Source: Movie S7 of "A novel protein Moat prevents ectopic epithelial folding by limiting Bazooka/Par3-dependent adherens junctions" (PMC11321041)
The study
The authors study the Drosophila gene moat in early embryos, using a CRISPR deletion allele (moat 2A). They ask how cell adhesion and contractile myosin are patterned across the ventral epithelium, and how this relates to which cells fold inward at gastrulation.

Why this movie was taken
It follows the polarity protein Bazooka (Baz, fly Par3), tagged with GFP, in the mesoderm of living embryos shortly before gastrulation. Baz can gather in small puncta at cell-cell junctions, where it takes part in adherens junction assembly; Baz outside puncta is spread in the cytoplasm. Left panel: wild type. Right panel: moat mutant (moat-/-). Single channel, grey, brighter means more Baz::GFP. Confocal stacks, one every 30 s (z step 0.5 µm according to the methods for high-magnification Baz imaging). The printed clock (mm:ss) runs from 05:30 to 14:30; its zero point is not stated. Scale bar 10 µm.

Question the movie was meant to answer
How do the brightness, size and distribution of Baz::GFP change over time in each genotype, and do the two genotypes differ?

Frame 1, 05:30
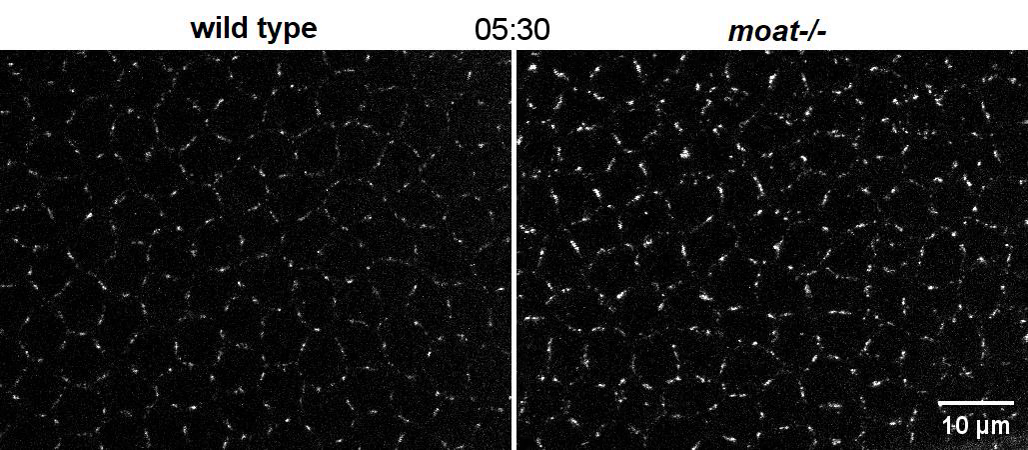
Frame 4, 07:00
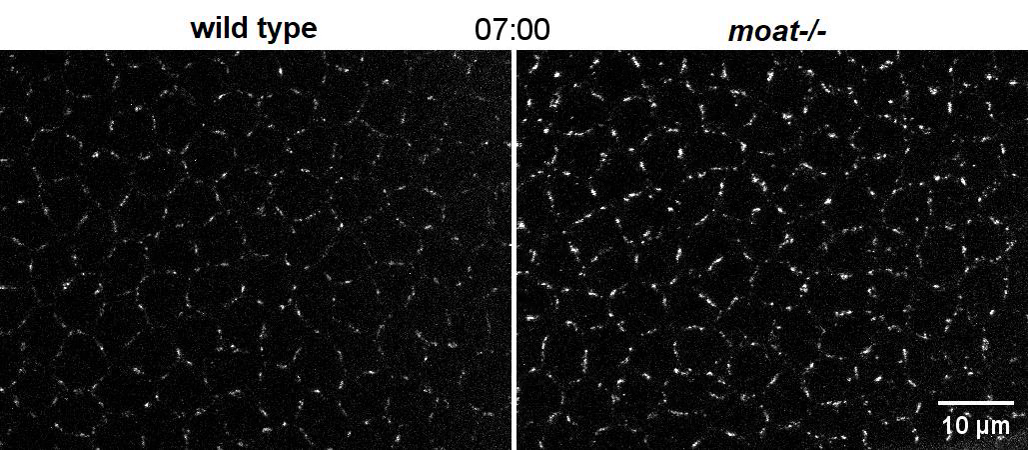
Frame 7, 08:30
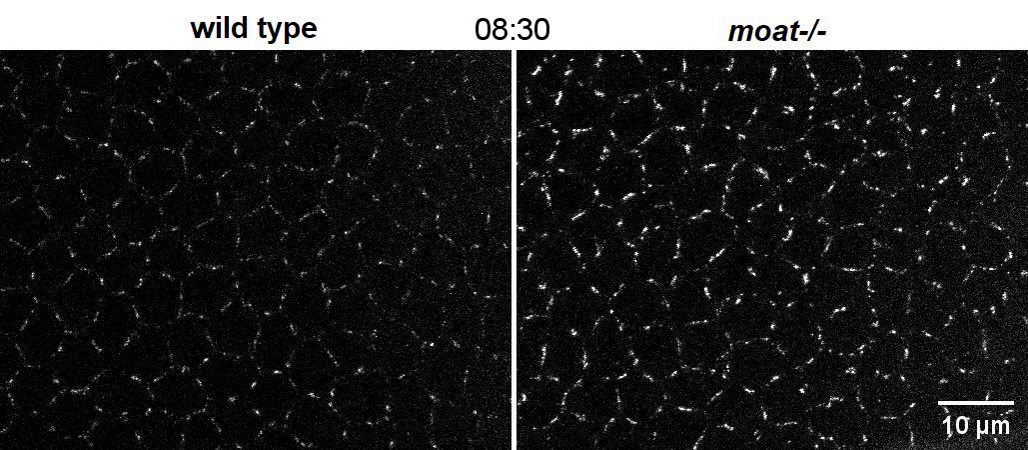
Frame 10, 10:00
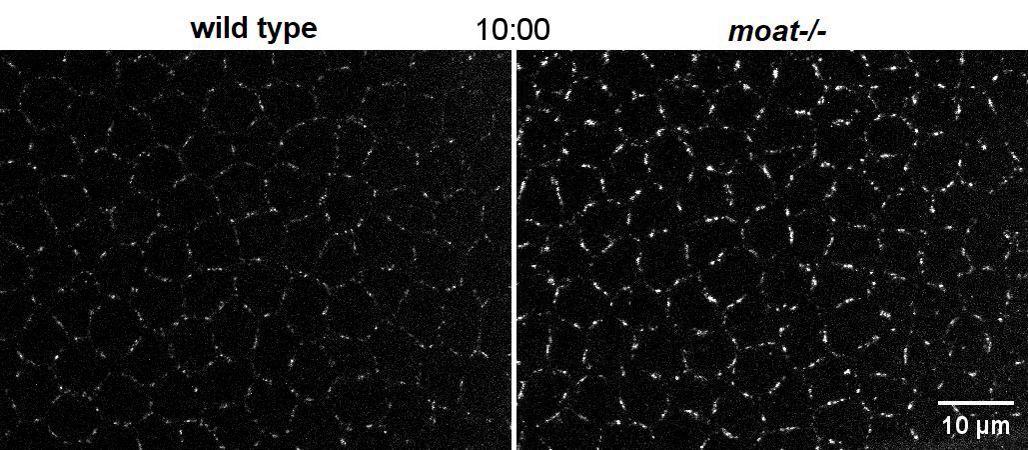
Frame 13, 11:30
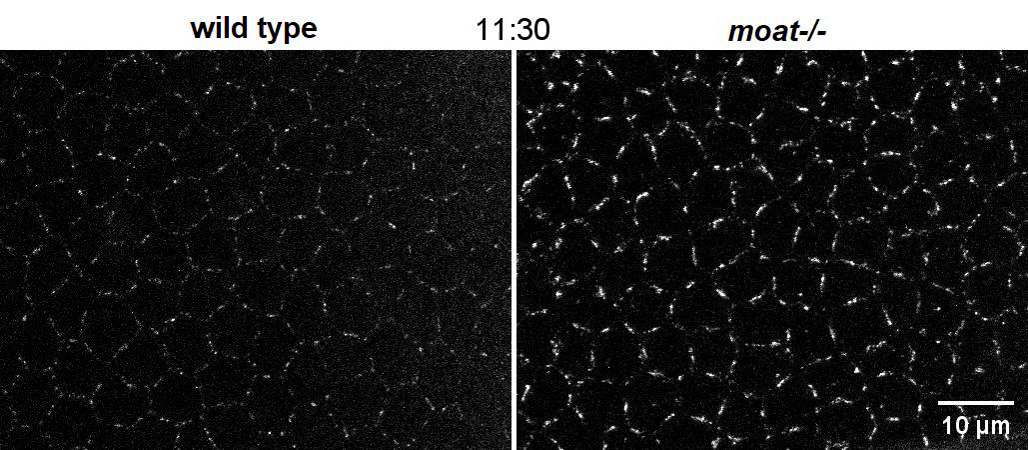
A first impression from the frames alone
Junctional Baz moves in opposite directions in the two genotypes before any visible constriction. Frames: wild-type puncta dim to fine specks, while mutant clusters enlarge and lengthen over the same 9 min; cells stay broad in both sheets. A display scale that is fixed within each panel could not create opposite trends. Inference: moat normally shifts the balance from cluster assembly or retention toward removal, and does so before contractility becomes obvious. There is one embryo per genotype, so stage, depth and GFP level remain open.

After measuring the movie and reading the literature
Bazooka fades in wild type, grows without moat
Just before the fly embryo folds, junction clusters of the polarity protein Bazooka fade and shrink in the one wild-type embryo shown but grow in the one moat mutant shown, as the source paper already reports and plots for three embryos.

What cannot be tested comes first: nothing here measures Bazooka turnover, myosin is not imaged, and the movie holds one embryo per genotype. The rest concerns what is seen.

Before the ventral furrow forms, the wild-type mesoderm loses Bazooka from its junctions. In this movie the wild-type panel does so and the moat panel does the opposite. Summed punctate signal goes to 0.63 in wild type and 1.33 in the mutant, and punctum area to 0.61 and 1.23. Six of six tiles fall in wild type and six of six rise in the mutant. A size measure independent of brightness scaling agrees, more modestly: 0.87 against 1.18. Sheet strain stays at about 3% or less in both, by a test that recovers an imposed 22% shrinkage, so the change does precede tissue-scale constriction.

Some results limit this. Mutant peaks barely change, partly because the display clips them, so growth is in area and total signal. The late mutant rise tracks background in frames 13-19, so some of it may be optical. Wild-type number rises or falls with threshold. An earlier cell-area segmentation suggested shrinking wild-type cells but was unstable.

In the one E-cadherin mesoderm movie the trends also oppose each other. In the one ectoderm movie Bazooka rises in both genotypes, which speaks against bleaching as the cause of the wild-type fall.

The interpretation is partly supported. That moat opposes cluster build-up fits. 'Toward removal' is untested. In ectoderm, where both genotypes gain Bazooka, mutant puncta end fewer and larger, which I read, as inference, as a brake on clustering, alongside Snail-dependent clearance in mesoderm.

The source paper states the finding directly: wild-type puncta diminish about 10 min before gastrulation, while mutant puncta 'continue to grow in size and intensity'. Fig. 5F plots three embryos; rescue and a western blot support it, Fig. 9 draws it, and the Discussion proposes that Moat limits punctum size and density. The work credited with the wild-type fall could not be opened; the nearest other paper opened is a review without moat.

Two small residues remain: unequal time courses in this single pair, weak for the reasons above, and time labels in Fig. 5E and 5G that fit the other movie's clock better than their own. Overall this is a true observation that is already published as the point of the movie.

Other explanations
1) Bleaching in wild type (about 5%). Against: background does not fall; ectoderm Baz::GFP rises under repeated imaging, though settings may differ; half-maximum area also shrinks.
2) Display scaling or gain (about 3%). Against: scale-free sizes still move oppositely. For: late mutant rise tracks dark level in frames 13-19 (rho 0.82), so part of the late brightness gain may be optical.
3) Focus or depth drift (about 10% as main cause). For: late haze in wild type; projection or single plane is not stated. Against: same fall in the low-haze half and N=3 stacks in Fig. 5F. A full-depth test cannot be run on this movie.
4) Stage mismatch (about 5%). For: clock zero is not stated and furrow depth is not shown. Against: N=3, rescue, and the E-cadherin movie.
5) More Baz protein (about 2%): opposed by the western blot.

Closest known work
PMC11321041 (opened): the source paper; same movie and same claim, N=3. Left as new: nothing of substance, only per-object numbers, a strain check and unequal time courses in one pair.
PMC7054018 (opened): review of Snail-mediated junction disassembly opposed by myosin; no moat.
PMC5515594 and PMC4738385 (Weng and Wieschaus 2017, 2016): tried, not available; cited for the wild-type fall, unchecked.
PMC2848566 (Baz modifier screen) and PMC5897711 (Baz retention in photoreceptors): search listing only.

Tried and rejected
Adaptive noise threshold: sensitive to haze, replaced by fixed thresholds and then scale-free size. A check gave no output; rerun as a check. Watershed cell areas were unstable; replaced by tile-registration strain with a positive control. Puncta number in wild type: sign depends on threshold, no claim. Cross-panel brightness: uncalibrated, no claim. Fall of diffuse signal in mutant ectoderm (28.8 to 25.3; wild type near 33) as a pool drawn into clusters: may be bleaching or focus, no claim.

